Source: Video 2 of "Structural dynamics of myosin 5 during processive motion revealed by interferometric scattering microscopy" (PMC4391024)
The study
The authors use purified proteins on a glass surface, with no cells. They follow single molecules of mouse myosin 5a, a two-headed motor that moves along actin filaments using ATP, by interferometric scattering microscopy (iSCAT), to learn how its heads move.

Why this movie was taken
It is the recording from which one of the paper's example tracks was taken, filmed more slowly than the 1000 frames/s recordings to locate the label more precisely. One head carries a 20 nm streptavidin-gold particle at its biotinylated N-terminus. Actin is rabbit skeletal muscle actin bound to the surface; ATP is 10 µM. There is no fluorescence: grey level is scattering contrast, which depends on the particle's height above the glass as well as its presence. Single panel, 64 x 64 pixels, 31.8 nm per pixel (about 2 x 2 µm), 100 frames/s, 5 s in total, no printed clock or scale bar. The paper compares the track with a surface-fixed gold particle from the same field; which spot that is, if within this crop, is not labelled.

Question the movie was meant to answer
How do the position and contrast of the gold label on one myosin head change over time?

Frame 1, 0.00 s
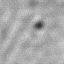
Myosin 5a is a dimeric motor: each of its two heads binds actin and hydrolyses ATP, and a long lever arm joins each head to the shared stalk. From other work, the heads alternate. ATP releases the rear head, the lever of the bound front head swings forward, and the freed head searches by diffusion for a site ahead. The molecule's centre thus advances about 36 nm while the moving head travels about 74 nm. Because one head normally holds on, the motor can take many steps without falling off. At 10 µM ATP, waiting for nucleotide should lengthen the pauses, probably to a few tenths of a second between moves of the same head. Gold on one head should therefore report alternate steps as jumps of about two pixels, and contrast may reveal changes in its height while detached.

The one compact, strongly dark spot is probably this gold, its width set by diffraction rather than by the 20 nm particle. Faint oblique bands nearby may include surface-bound actin, though uneven background could look similar, and the weaker dark patch near the field edge is unidentified. A single frame cannot distinguish a walking motor from fixed gold, nor say whether the labelled head is bound or in which direction it would walk.

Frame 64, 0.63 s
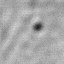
The labelled head takes one forward step, which shows that the spot is a walking motor and not surface-fixed gold. It holds one actin site until 0.42 s, and by 0.44 s its gold sits about 67 nm further on, with only one slightly paler frame between. The bands and the weaker patch stay put, so stage drift does not explain the move. A long wait followed by a quick jump fits a head that stays bound until ATP releases it and is then carried past its partner. The distance is close to the mean of 74 nm reported for this label (PMC10990141).

At 0.52 s the gold slips back by about 9 nm and darkens by about 15% in the same frame, then holds there to 0.63 s. In the same assay a small shift of this kind accompanies the step of the unlabelled partner (PMC10990141), so the partner has probably just moved ahead, leaving the labelled head at the rear. No such shift is seen in the first dwell, so the labelled head was perhaps already the rear head when recording began. The move runs roughly parallel to the oblique bands, which makes actin a more plausible source for them. The walk points toward the barbed end, as known from other work.

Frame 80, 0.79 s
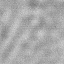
The labelled head stays bound for most of this interval and is then released. From 0.63 to 0.76 s it holds the same site with nearly constant contrast, completing a dwell of about 0.3 s since it landed at 0.44 s. With the partner probably ahead since 0.52 s, the labelled head is at the rear, so it waits only to lose ADP and bind ATP. At 0.77 s its gold is about half as dark but not displaced, at 0.78 s only a weak signal remains, and by 0.79 s none can be found. The background and the weaker patch keep their places.

The half-strength frame is what a head leaving partway through a 10 ms exposure would give. The further loss suggests that the detached gold sits at a height where its contrast nearly cancels, because the reach of a tethered head is too short for sideways blur alone to erase it. Departure of the whole motor or loss of gold from the head is also possible. Reappearance further along the track would favour a step; lasting absence, the end of the run. A faint oblique band shows through the vacated site, roughly along the earlier step, and is possibly the actin track.

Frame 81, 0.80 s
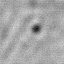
The labelled head completes its second forward step and is bound to actin again. Its compact dark signal returns at full strength by 0.80 s, about 65–70 nm beyond the site it left at 0.77 s and in the same direction as before. So the motor did not leave the filament and the gold was not lost.

The detached phase took about 30 ms, from the first fading to the return. During it the partner presumably held actin, since a motor released into solution would probably have diffused away. The signal is lost as one site is left and regained as the next is reached, which ties the contrast loss to stepping and makes a chance recording fault unlikely. The new site lies on the faint oblique band that ran through the empty area, which adds some support for that band being the filament.

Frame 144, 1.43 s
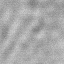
The labelled head holds one actin site from 0.80 to 1.42 s and is then released. During this dwell its partner probably steps. At about 1.11 s the gold shifts back by 7 nm and stays there, the same small signature seen at 0.52 s, while its contrast rises slowly by a few per cent across the dwell. The labelled head would then have waited roughly 0.3 s as the front head and another 0.3 s as the rear one. From other work, a rear head loses ADP at about 12 per second and binds ATP at about 0.9 per µM per second (PMC3572133), so each of these waits should average about 0.2 s at 10 µM.

By 1.43 s the strong signal has gone while the background persists. About a fifth of the contrast remains near the vacated site, more than at empty positions elsewhere, so it probably includes weak gold from the detached head. The longer streak in which it lies, about 0.3 µm, is too long for one head's search and is probably filament or fixed background. Departure of the motor cannot yet be excluded.

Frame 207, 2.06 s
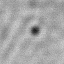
The labelled head completes its third forward step and is bound to actin again. Its gold is faint from 1.43 to 1.45 s, then at full contrast by 1.46 s, about 75 nm beyond the site it left. The faint signal at 1.45 s already lies close to the new site, so the head was probably landing near the end of that exposure. The detached phase lasted about 30 ms, much like the one before.

The head then holds this site to 2.06 s. At 1.88 s its gold shifts back by 6 nm and darkens by about 6% in the same frame, probably as the unlabelled partner steps past it. That leaves the labelled head at the rear, next in line to be released by ATP. The partner's step does not carry the labelled motor domain away, which stays bound where it landed. The small shift probably reports a tilt of that domain or of its gold as the lever swings forward, though this movie cannot separate the two.

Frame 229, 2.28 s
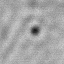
The labelled head stays bound at one actin site and waits for release. Its gold keeps the same position and contrast from 2.06 to 2.28 s, extending the dwell that began at 1.46 s to about 0.82 s, the longest so far. Nothing resembling the small partner-step shift occurs here, as expected if the partner already stepped at 1.88 s and the labelled head is now the rear one.

The long dwell contains two successive waits of about 0.4 s each, one before and one after the partner's step. From other work, each wait involves ADP release at about 12 per second and ATP binding at about 0.9 per µM per second (PMC3572133), so the two waits together should average about 0.4 s. The present dwell is about twice that, which chance alone can give. No stall of the motor is needed, although brief contact of gold or head with the glass cannot be excluded.

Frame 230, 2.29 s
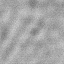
The labelled head's dwell of about 0.82 s ends abruptly, most simply because ATP has released it from actin. Its strong gold signal falls to about a quarter within one 10 ms frame, while the surrounding bands and patches persist, so a loss of illumination is unlikely. Gold does not blink as a fluorophore can. A rise of the head on its tethered lever could nearly cancel the signal, as happened during the two earlier losses that ended in steps.

The faint streak left behind resembles the one at 1.43 s, but its darker end has moved along the track with the motor. That part is therefore probably weak gold from the detached or just-landing head, centred roughly 30–50 nm ahead of the vacated site. The rest of the streak is probably filament or fixed background. So weak a signal cannot give a reliable sideways position. A step still requires rebinding about 74 nm further on.

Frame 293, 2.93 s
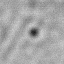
The labelled head takes its fourth forward step and is bound to actin again. Its gold is back at full strength by 2.30 s, the very next frame, about 80 nm beyond where it was at 2.28 s. Measured between the steady positions of the two dwells the move is about 70 nm. The detached phase therefore lasted only about 10 ms, the shortest of the clear losses so far, which shows how variable the search for a new site is.

The head then holds its new site to 2.93 s. At 2.76 s the gold shifts back by about 7 nm and darkens by 9% in the same frame, with a small sideways component. This repeats the signature seen in each dwell since the first step and most simply marks the unlabelled partner stepping ahead. The two heads thus alternate, as hand-over-hand walking requires, although the partner itself is never seen.

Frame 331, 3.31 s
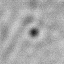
The labelled head stays bound at one site from 2.93 to 3.31 s, with steady position and contrast. This extends the dwell that began at 2.30 s to about 1.0 s, now the longest. Since the partner probably stepped at 2.76 s, the labelled head has now waited as the rear head for about 0.55 s, still holding actin and presumably waiting to lose ADP or to bind ATP. Two such waits in sequence should average about 0.4 s at the rates known from other work (PMC3572133), so a second is uncommon but not impossible. Temporary contact of gold with glass or an obstacle could contribute, but neither can be seen.

At 3.31 s a faint patch about 0.4 µm from the gold looks darker. That is far beyond the reach of a head tethered to this motor, so it is not the labelled head searching. It could be another particle or motor near the surface, or a background fluctuation; one frame cannot decide.

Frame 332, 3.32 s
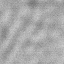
The labelled head has probably been released from actin, ending a dwell of about 1.0 s. Its gold vanishes within one 10 ms frame, while the bands and the patch at the field edge persist, so illumination did not simply fail. Each earlier loss of this kind ended with the gold about 65–75 nm further on, so ATP-driven release at the start of another step is the likeliest reading.

The loss is more complete than before, with no dark gold signal left near the vacated site. That would fit a detached head held at a height where its contrast cancels, rather than one ranging over many heights in 10 ms. Departure of the whole motor would look the same. The faint streak is darkest about 0.3 µm away, beyond a tethered head's reach, so that patch is not this motor's gold. The separate patch that darkened at 3.31 s has already faded, favouring a brief fluctuation or passing particle. Only the gold's next position can separate step from departure.

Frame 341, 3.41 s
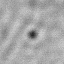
The labelled head completes its fifth forward step after an unusually long detached phase. Its gold leaves no detectable dark signal from 3.32 to 3.39 s, shows as a weak spot at 3.40 s, and is at full strength by 3.41 s, about 80 nm beyond the position it left. Measured between steady dwells the move is about 74 nm. The weak spot lies within about 20 nm of the new site, so the head probably landed late in that exposure.

The same motor very probably made this move, because the gold returns one normal step further along the same straight path. The partner must then have held actin alone for 80–90 ms. For all that time the detached gold stayed nearly invisible, which fits a head kept in a restricted position and height better than one sampling every height within reach. Modelling of myosin 5 likewise needs a joint with a preferred angle between the levers to reproduce the measured search (PMC7054003). What delayed the landing is not shown; slow ATP hydrolysis or lack of a well-placed actin site are guesses.

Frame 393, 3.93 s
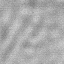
The labelled head stays at its new site for about half a second and is then released again. Early in this dwell, at 3.50 s, its gold shifts back by about 7 nm and darkens by 7%, most simply because the unlabelled partner steps ahead after a wait of only 0.1 s. The labelled head then waits at the rear for about 0.4 s with steady position and contrast, until 3.90 s.

At 3.91 s the gold is about half as dark but still at the same site, and at 3.92–3.93 s it is gone. That sequence fits ATP releasing the head partway through the 3.91 s exposure. The gold and its diffraction ring have both vanished while the faint streak beneath and the other bands persist, so the streak is fixed background, possibly the filament. The gold has probably moved to a height where its contrast cancels, as in earlier steps, although departure of the motor would look similar. Return about 74 nm further on would show a step.

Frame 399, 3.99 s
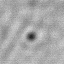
The labelled head completes its sixth forward step. Its gold stays almost absent through 3.97 s, shows as a weak spot at 3.98 s and reaches full contrast at 3.99 s, about 80 nm beyond the position it left at 3.91 s. Measured between steady dwells the move is about 74 nm, so the run continues.

The weak spot lies within about 20 nm of the new site and would arise if the head bound partway through that 10 ms exposure, or if the gold was still at a different height. The detached phase lasted about 70–80 ms, the second long one in a row. At 3.94–3.95 s a very faint darkening appears between the old and new sites, close to the level of background flicker, so it is only a possible glimpse of the searching head. Through this time the partner presumably held actin alone.

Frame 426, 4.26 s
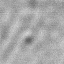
The labelled head takes its seventh forward step and has begun its eighth. Its gold holds one site until 4.07 s, and within that dwell it shifts back by about 10 nm at 4.02 s, probably as the partner steps only 0.03 s after the labelled head landed. From 4.08 s the gold fades, and it is at full contrast by 4.13 s about 80 nm further on. It stays there to 4.25 s, with another small backward shift and 6% darkening at 4.18 s that most simply marks the partner's next step. At 4.26 s the gold is about half as dark and another 65 nm or so on in the same direction, so the head may be landing or still detached.

The passage between sites is unusually revealing. The gold is weak at 4.08 s, recovers most of its contrast at 4.10 s some 10–15 nm short of the next site, weakens again at 4.11–4.12 s, and only then settles. The head may have touched actin briefly without holding, or passed through a height that gives strong contrast. During the weak frames the gold lies roughly 50 nm beyond the old site, already past the midpoint, but so weak a signal cannot tell whether it sits beside the filament.

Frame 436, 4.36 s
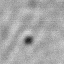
The labelled head completes its eighth forward step, soon after the seventh, and is again strongly bound to actin. The half-strength gold at 4.26 s lay close to where full contrast appears from 4.27 to 4.36 s. Landing partway through the 4.26 s exposure is therefore more likely than a head still searching elsewhere, though a raised head almost over its site would look similar. The step measures about 68 nm and took only about 10 ms.

The two latest moves of this head total about 150 nm, close to twice 74 nm. In hand-over-hand walking the partner must have stepped between them, and the small shift at 4.18 s is its likely trace. At about 4.30 s the gold again darkens and slips back by a few nanometres, weaker than before but suggesting that the partner has already stepped once more. The dwell between the two moves was only about 0.13 s, shorter than the 0.4 s average expected for ADP release and ATP binding in both heads (PMC3572133). The motor is therefore stepping quickly here, within the range that chance allows.

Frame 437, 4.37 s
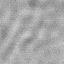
The labelled head has probably been released from actin again, ending a dwell of only about 0.1 s. Its gold is at full strength at 4.36 s and nearly gone one frame later, while the surrounding bands and the patch near the field edge persist. For this head to leave, its partner should have stepped ahead first, which the small shift at about 4.30 s suggests, and ATP should then have bound the labelled rear head. Two such waits should average about 0.4 s at 10 µM ATP once ADP release is included (PMC3572133), so 0.1 s is short, though chance allows it.

The faint dark remnant is centred close to the vacated site but stretches along the streak. It keeps about a quarter of the bound contrast, more than empty parts of the track show, so it probably combines the filament or fixed background with weak gold. A head that was still bound for the first milliseconds of the exposure could supply that. Departure of the whole motor remains possible; rebinding about 74 nm further along would establish a ninth step.

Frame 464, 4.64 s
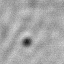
The labelled head has completed its ninth forward step and is strongly bound to actin again, so the loss at 4.37 s was not the motor leaving. Its gold is back at about 70% contrast at 4.38 s and fully by 4.39 s, about 75 nm beyond the dwell it left. The detached phase thus lasted only 10–20 ms, and the head rebound quickly while its partner presumably held on.

The head holds this site to 4.64 s, a dwell of about 0.25 s and ordinary at 10 µM ATP. At about 4.54 s its gold shifts back by 6–7 nm and darkens by 6%, most simply because the partner steps ahead and the labelled head becomes the rear one. The paper reports an ångström-level change in the bound motor domain linked to the power stroke. The shift seen here is in the gold, which stands off from the head, so a small tilt of the domain could be enlarged at the particle; that is a guess.

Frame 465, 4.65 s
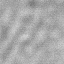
The labelled head has probably been released from actin for a tenth step, ending a dwell of about 0.26 s. That is within the usual range for ADP release and ATP binding in both heads at 10 µM ATP (PMC3572133). Its gold goes from full strength to nearly nothing within one 10 ms frame, while the bands and the patch near the field edge persist. If this is release, the partner, which probably stepped ahead at 4.54 s, now holds the motor on the track.

The vacated site lies on the faint streak, which continues beyond it on both sides and runs parallel to the recent steps. That strengthens its reading as the actin filament, with some track probably left to walk. The gold's own signal is now almost indistinguishable from background. The pale area beside the site is almost 0.2 µm away, too far to be this head with reversed contrast. Detachment of the whole motor is still possible; rebinding about 74 nm further on would decide.

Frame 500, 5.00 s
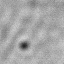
The labelled head takes its tenth and eleventh forward steps and ends the recording bound to actin. After the loss at 4.65 s its gold is almost invisible for about 40 ms, apart from a weak spot at 4.67 s between the old and new sites, and is back at nearly full contrast by 4.69 s about 70 nm further on. It holds that site to 4.82 s. At about 4.74 s it shifts back by 6 nm and darkens by about 10%, probably as the partner steps.

At 4.83 s the gold is clearly paler but not displaced, at 4.84 s it is pale near the next site, and by 4.85 s it is steady about 80 nm beyond the old one. Contrast dropping before position changes suggests ATP released the head partway through the 4.83 s exposure, though gold at a different height could look similar. The move took about 20 ms, while the partner presumably held on.

The head then stays bound to 5.00 s with no clear further shift, as expected if the partner has not yet stepped. Its gold is paler here than in recent dwells, which may reflect a different height or uneven background. The run's end is not seen.

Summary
Myosin 5a walks by alternating its two heads: ATP releases the rear head, the partner holds actin, the leading lever swings forward and the freed head rebinds ahead. The gold reports one head directly. That head takes eleven forward steps over 5 s and advances about 800 nm in one direction: roughly 205 nm by 2.06 s, 570 nm by 4.26 s and 800 nm by 5.00 s. The steps come at about 0.43, 0.78, 1.44, 2.29, 3.36, 3.94, 4.10, 4.26, 4.37, 4.67 and 4.84 s. Each measures about 64–82 nm, averaging about 73 nm, close to the 74 nm mean for this label in later work (PMC10990141).

The unlabelled partner also leaves a trace. In nearly every complete dwell the gold slips back once by about 4–10 nm and usually darkens by 4–15%, most often in the same frame. In the same assay such a shift accompanies the partner's step (PMC10990141). One move of the labelled head per 0.45 s agrees with about 0.4 s expected at 10 µM ATP from published ATP-binding and ADP-release rates (PMC3572133).

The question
Answered for position, partly for contrast. Position changes as a staircase: the head holds a site for about 0.1–1.0 s, then moves one step along a nearly straight path. The clearest moves are at 2.28–2.30, 3.31–3.41 and 4.82–4.85 s, and the clearest partner shifts at 0.52, 1.88, 2.76 and 3.50 s. Contrast is high whenever the head is bound and drops at every step, slightly in the first and strongly in the rest, for about 10–90 ms. Because each strong loss ends one step further on, it is neither a recording dropout nor the end of the run. It fits a detached head at another height, but height itself, and a confined position beside actin, cannot be fixed from these weak signals. Comparison with the paper's fixed gold was not possible, as that particle is not identified here.

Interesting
1. The head's pace was uneven: five steps by 3.41 s, then six between 3.9 and 4.9 s. Long dwells still contained a partner shift partway through, so both heads were slow early and fast late. Chance, surface contact or an obstacle on actin could explain this. Confidence in the cause is low; dwell statistics from many motors, at several ATP concentrations and on suspended filaments, would test it.

2. Detachment varies from about 10 to 90 ms and can be almost invisible, as at 3.32–3.39 s. At 4.10 s the gold regained most of its contrast just short of the next site, then faded for two frames before settling, perhaps a brief failed landing. I am confident of the signal but not of its cause. Recording at 1000 frames/s or faster, with height calibrated on gold at known distances, would test it.

3. The bound positions lie within about 10 nm of one straight line although step length varies. This agrees with myosin 5 keeping to one face of actin by choosing among nearby subunits (PMC10990141), although the glass may restrict its choice. Confidence is moderate; three-dimensional tracking on suspended actin would separate these.

